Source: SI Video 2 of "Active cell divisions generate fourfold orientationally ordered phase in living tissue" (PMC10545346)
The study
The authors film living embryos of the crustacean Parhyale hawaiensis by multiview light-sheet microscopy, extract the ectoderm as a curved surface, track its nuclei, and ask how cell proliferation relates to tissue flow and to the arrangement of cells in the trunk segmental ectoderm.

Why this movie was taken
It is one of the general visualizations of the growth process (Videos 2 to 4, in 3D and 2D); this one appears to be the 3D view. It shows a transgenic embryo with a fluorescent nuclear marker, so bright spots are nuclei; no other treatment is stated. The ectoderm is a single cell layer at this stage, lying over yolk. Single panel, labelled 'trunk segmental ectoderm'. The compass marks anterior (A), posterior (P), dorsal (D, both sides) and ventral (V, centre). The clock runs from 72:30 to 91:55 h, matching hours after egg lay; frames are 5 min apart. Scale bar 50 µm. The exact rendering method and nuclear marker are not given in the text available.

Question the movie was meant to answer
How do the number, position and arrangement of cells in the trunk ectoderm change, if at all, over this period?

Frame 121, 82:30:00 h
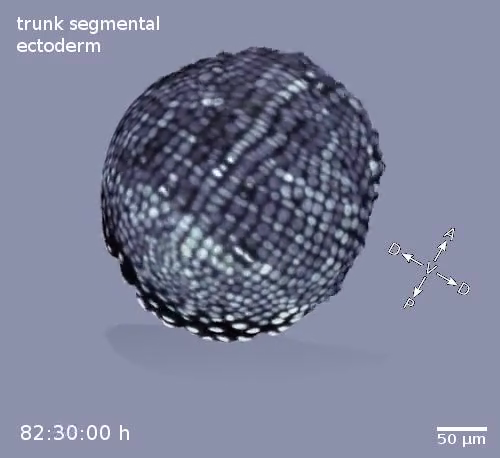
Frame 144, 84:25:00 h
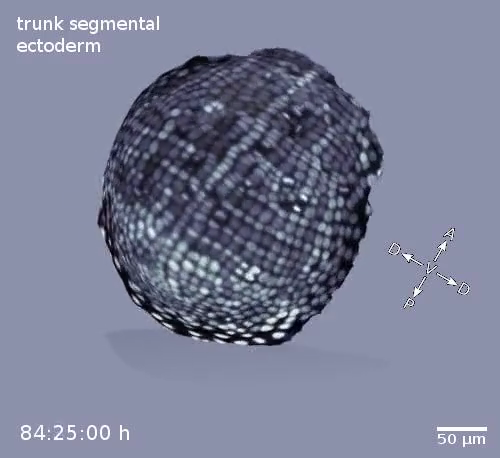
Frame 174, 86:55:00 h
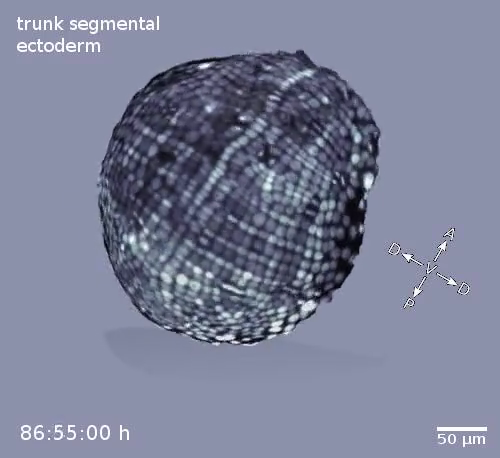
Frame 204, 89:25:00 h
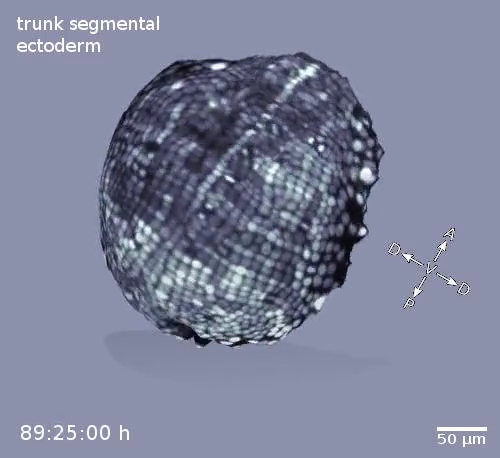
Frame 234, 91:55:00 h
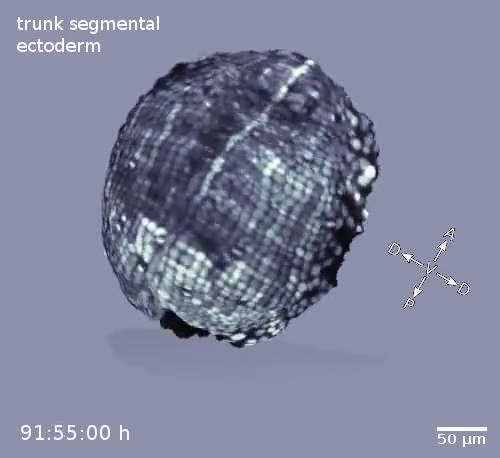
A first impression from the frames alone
Recurrent opening at one site near the posterior midline. From about 88:00 a dark pit reopens at nearly the same place, with dense nuclei curving round it, and it is largest near 90:45 and 91:55. Its size changes too abruptly for tissue alone, so the surface fit clearly contributes. The fixed site close to the midline axis could still mean that the fit fails where the epithelium really dips inward, for example at an early hindgut or telson invagination. That interpretation is a guess; the summary treats the gap mainly as an artefact.

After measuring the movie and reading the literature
Posterior "opening" is a surface-extraction gap
A dark pit that seems to open near the tail end of this crustacean embryo is most likely a gap in the computed surface, because another movie of the same embryo at the same times shows packed nuclei filling that spot.

Raw sections and a second embryo could not be examined, so what follows concerns one embryo and cannot show depth.

By about 88 h the Parhyale germband has covered most of the posterior yolk. In SI Video 2 a black pit then appears near the posterior midline. The first reader saw it correctly: it recurs at one site and is largest after 90:30. The question is whether the epithelium opens or dips there.

SI Video 3, the flat map, shows the same gap. It appears at frames 188-192, flickers, opens widely from frame 217, partly refills at frame 226 and is wide open again at frame 228. An opening in tissue would not be expected to do this in ten minutes (inference).

The deciding test is SI Video 4, which unrolls the whole embryo with another parameterization. It is the same recording, mirrored: outside the gap it matches Video 3 with correlation 0.88-0.92, against 0.17 when not mirrored. I outlined the gap from Video 3 alone. In 14 of 14 sampled gap frames, Video 4 has tissue there (brightness 61-73 against 10-17), with at most 4.1% dark pixels. A real nucleus-free patch in Video 4 is 83% dark. The weakest frames are the small early gaps: at 189 and 195 Video 4 is somewhat dimmer, and frame 207 has one nuclear peak; the ten frames from 217 on have 6-14. The black hole is therefore not a hole in the nuclear sheet, unless Video 4 is projecting deeper nuclei, which is unlikely because they continue the neighbouring pattern.

The Methods suggest how the gap arises: a static seed surface is displaced along its normals to a depth chosen by a classifier within finite layers. A wrong depth gives emptiness. Similar tears occur elsewhere at frames 1, 5 and 37, with Video 4 intact, which meets the first reader's own refutation condition.

Why this site fails late is untested. The authors label a tail fold just anterior at 91.6 h (Fig. S24), and its growth may move the posterior tip away from the seed. A true shallow dip could do the same. Nuclear counts at the site stay steady in Video 4 (7.6 to 8.0) while they fall at the fold (8.2 to 4.8), but the flow measure failed its control, so a dip is not excluded.

The paper prints the notch in Fig. 1e without comment; Figs 2-4 and the tracked rows of SI Video 5 lie anterior or earlier. Verdict: artefact, useful as a caution about these renderings.

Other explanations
1. A shallow hindgut or telson dip causing the misfit (10%; a cause of the artefact, not an alternative to it). For: fixed place near the midline, late timing. Against: in Video 4 nuclei within 15 px are steady (7.6 to 8.0) and flow shows no convergence (+0.22), while at the tail fold the count falls 8.2 to 4.8. Weak points: the flow test failed its control (fold only -0.035; trunk +0.235), the left flank also fell slightly (9.2 to 8.6), and Video 4 has no depth. Fig. S24 curvature does not cover this site.
2. True hole, tear or cell loss (2%). Against: site filled in 14 of 14 gap frames, partial refilling between frames.
3. Video 4 projects deeper nuclei over a real hole (3%). For: extra blobs in Video 4. Against: by eye, the nuclei in the gap match and continue the neighbouring sheet.
4. An object hiding the tissue (under 1%). Against: the gap is at background brightness.

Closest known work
PMC10545346 (source, opened): nearest. It prints the same gap in Fig. 1e and describes the pipeline; what differs is only that it does not discuss or explain the gap. Nothing biological is left as new; what is added is the cross-check showing the gap is filled in Video 4.
PMC5929908 (opened, passages; multi-view light-sheet of Parhyale): germband at the posterior pole by S15 and posterior flexure at S18; my search for proctodeum, hindgut and anus terms returned no passage on a posterior opening.
PMC11838551 (opened, passages; Blender tissue cartography): onion-like multilayer projections; passages read do not describe gaps from a misfit surface.
Other hits were seen as titles and openings only.

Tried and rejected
Dark area in the Video 2 render mixed the pit with dark yolk and rim shading. The gap mask of a check was circular (it required Video 4 to be bright) and is replaced by; a check is kept only for gap size and position. Flow divergence failed its tail-fold control. SI Videos 5 and 7 do not show the site.

